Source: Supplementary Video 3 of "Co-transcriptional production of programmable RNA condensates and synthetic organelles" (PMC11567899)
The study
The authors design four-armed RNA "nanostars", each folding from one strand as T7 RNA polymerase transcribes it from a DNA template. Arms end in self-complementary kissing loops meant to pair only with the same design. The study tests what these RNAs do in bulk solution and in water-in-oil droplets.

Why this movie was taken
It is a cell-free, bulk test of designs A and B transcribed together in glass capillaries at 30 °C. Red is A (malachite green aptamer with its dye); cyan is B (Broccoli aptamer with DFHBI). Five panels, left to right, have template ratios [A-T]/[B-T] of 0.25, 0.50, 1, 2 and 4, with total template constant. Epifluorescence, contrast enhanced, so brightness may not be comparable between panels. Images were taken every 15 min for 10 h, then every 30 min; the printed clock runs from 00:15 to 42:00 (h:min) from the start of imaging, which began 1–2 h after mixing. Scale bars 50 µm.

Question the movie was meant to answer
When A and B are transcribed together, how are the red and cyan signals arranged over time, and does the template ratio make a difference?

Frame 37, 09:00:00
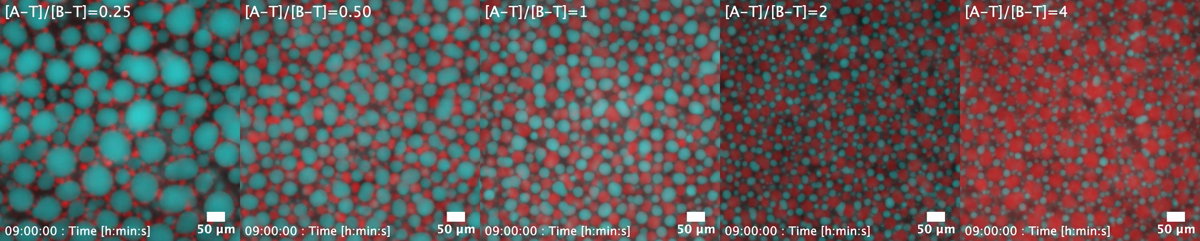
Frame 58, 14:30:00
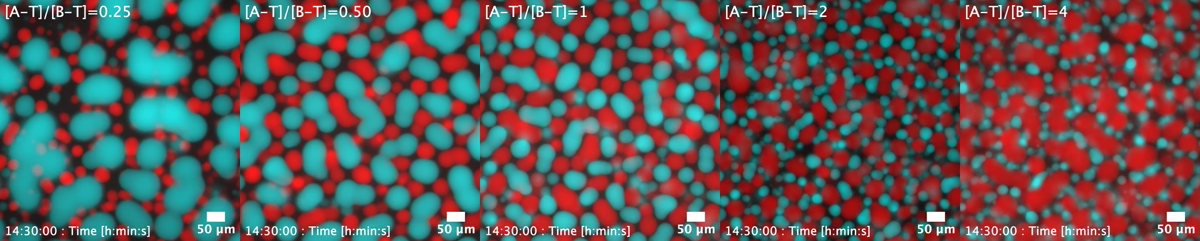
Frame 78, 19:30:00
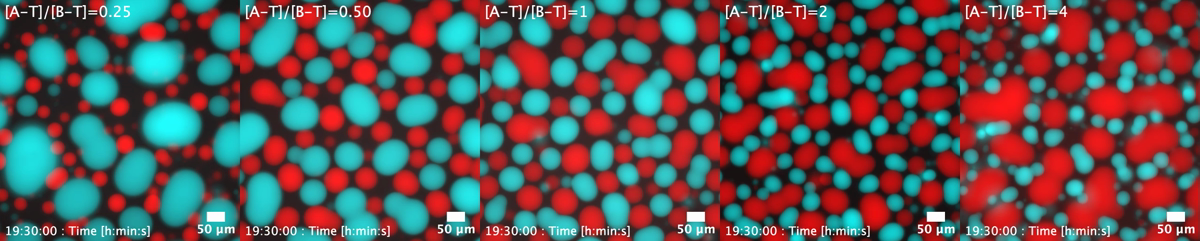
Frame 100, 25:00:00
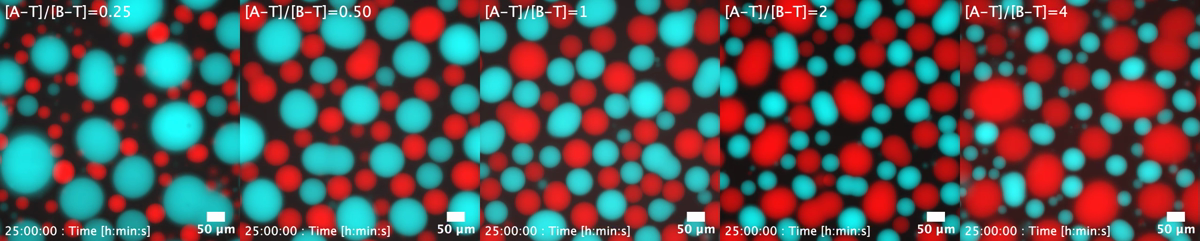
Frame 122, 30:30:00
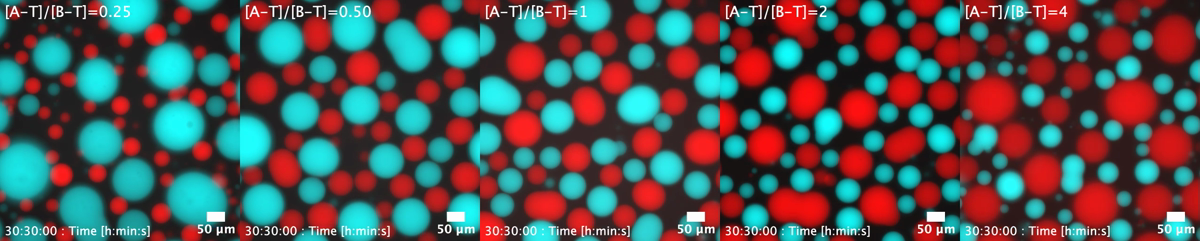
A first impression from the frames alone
Three A droplets sit apparently touching for hours without fusing. Seen: from about 14:30 to 21:30, three A droplets of about 25 µm lie in a near-straight row with outlines that nearly touch or overlap, and each stays distinct. By 23:00 the row has changed to fewer or rearranged droplets. The notes estimate 1–2 min per µm for rounding, so a 25 µm pair should finish in under an hour once joined. Inference: the slow step can be starting fusion rather than flowing afterwards. Possible barriers are a thin solution film, few unpaired loops at the surface, charge repulsion, or simply different heights. If the barrier is real, it helps explain why coarsening stalls late, and 'few partners in reach' is not the whole reason.

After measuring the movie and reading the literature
Droplets that seem to touch were mostly not touching
Three red RNA droplets looked as if they touched for about eight hours without merging, but the middle one was clearly at a different height for part of that time and merged with a neighbour within about half an hour once it moved against it, so this row does not show a barrier to starting fusion.

Liquid droplets of the same RNA should merge once they touch. The first reader saw three A droplets in a row beside a large B body, apparently touching for hours, and suggested that starting fusion might be the slow step. The decisive test, a z-stack over time, does not exist; what follows rests on blur and overlap in single-plane images of one row.

The row is real. Three separate peaks are present from 14:30 to 22:30, and the middle droplet leaves by 23:00. The droplets are 33-38 µm wide, not 25 µm. A fit of blurred spheres shows the middle droplet alone strongly out of focus from 15:00 to 19:00 (about 2.9 px of blur against 1.1 px for both neighbours), then in focus in one step at 19:30 with nearly the same total brightness. It changed height. Before that, its image overlapped the left droplet's by 7-9 µm, and the two later drifted apart, which fusing liquids do not do; separate spheres need an offset of more than 20 µm. For this pair, one of two in the row, the first reader's own refuting condition is met, by focus rather than confocal.

For the other pair the case is weaker. From 20:30 to 22:30 the middle droplet was near focus and its outline met or overlapped the right one without fusing. An offset of 7-14 µm would keep them apart, but none was measured. After the middle droplet moved between 22:30 and 23:00, the pair began to round at the next sample and was nearly round by 25:00. One nearby A pair, the only control followed from approach, fused as its gap closed.

Elsewhere the evidence is mixed. In the main movie 42 of 406 silhouette contacts lasted at least 3 h, mostly unexamined. In Video 4, where no opposite-type condensates cage them, three B contacts in one field, two sharing a droplet, seemed to touch for 13-26 h. Allowing for unequal spheres resting on glass, they stayed about 0.5-2.5 µm apart and merged when the gap fell to zero. That fits prompt fusion, but also a thin repulsive film or pinning, and is near fit accuracy.

The paper attributes the plateau to caging and measures rounding, not waiting. Fig. S7 shows abutting, unfused B droplets. Simulations describe such arrest, and other RNA nanostars fuse very slowly.

Verdict: the row exists, but it does not support a fusion barrier. Projection explains one pair well and the other probably; a barrier elsewhere is untested.

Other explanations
1. Genuine barrier to starting fusion (film, few free loops, charge). For: M-R apparent contact for 2 h after M came near focus; Video 4 pairs holding 0.5-2.5 µm apart for 13-26 h; confocal Fig. S7 shows abutting, unfused B droplets after 48 h. Against: M-R fused at the first sample after the hop; 1 of 1 control A pair fused as its gap closed. About 20% for M-R, under 5% for L-M. Waits under 30 min cannot be seen.
2. Caging by B condensates, the paper's explanation of the plateau. For: L and R lie against B bodies and move as these round up. It can hold droplets in place but does not by itself keep touching droplets separate. Probably contributes (about 60%, not exclusive); not tested.
3. Droplets pinned on the glass a micrometre or so apart. For: one Video 4 pair kept a floor-geometry gap of 0.7-2.0 µm for 24 h; Fig. S7 shows flat contact with glass. About 20% for M-R's last 2 h; not tested.
4. Slow rounding mistaken for no fusion. Against: M left L and hopped with no neck. Under 5%. It does matter for the first reader's expectation: rounding took about 2-2.5 h.
5. Duplicated frames, bleed-through or display scaling. Duplicates halve the sample count, but the separate maxima persist in unique frames. Under 3%.

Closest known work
Nearest: PMC11567899 (source, opened in passages): same system and movie; caging and slow coalescence. Left over: a check of one row showing that apparent contact is not real contact for part of the time; this is a caution, not a new effect.
PMC11289419 (opened, passages): RNA nanostars, one variant not fusing over 3 h, another with η/γ 57.8 min/µm. Same: slow or absent fusion. Differs: sequence designs and slow flow, not a delay before the neck.
PMC11788481 (opened, passages): simulations where long-lived sticker bonds stop touching condensates from merging. Same: the barrier idea. Differs: simulation, not RNA nanostars.
PMC10044877, PMC13507995, PMC12548355: abstract openings only.

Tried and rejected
First examined another A pair right of the lower B body; not the described row, kept as the one fusion control. A second A pair (x≈150, y≈98) was already overlapping when the fit began and says nothing on waiting. Automated silhouette contact times tolerate about 3-µm gaps, so their long tail (42 of 406 at 3 h or more) was not accepted as a barrier, nor was it explained case by case. The longest 0.25-panel case (62 and 43 µm) had a fitted gap of 2.5-6.7 µm. A 17-h Video 1 contact lies at the panel edge and was dropped; other long Video 1 contacts and four unfused long Video 4 contacts were counted but not fitted. Video 4 pairs first looked like real delays in focus; the floor-geometry test weakened that but did not exclude it. The M-R time constant, about 0.8 h at 17 µm radius, is slower than the paper's slope alone gives (0.6 h) and than its full fit with intercept (about 0.3 h), my arithmetic on checks. Two-sphere fits after merging were not used.

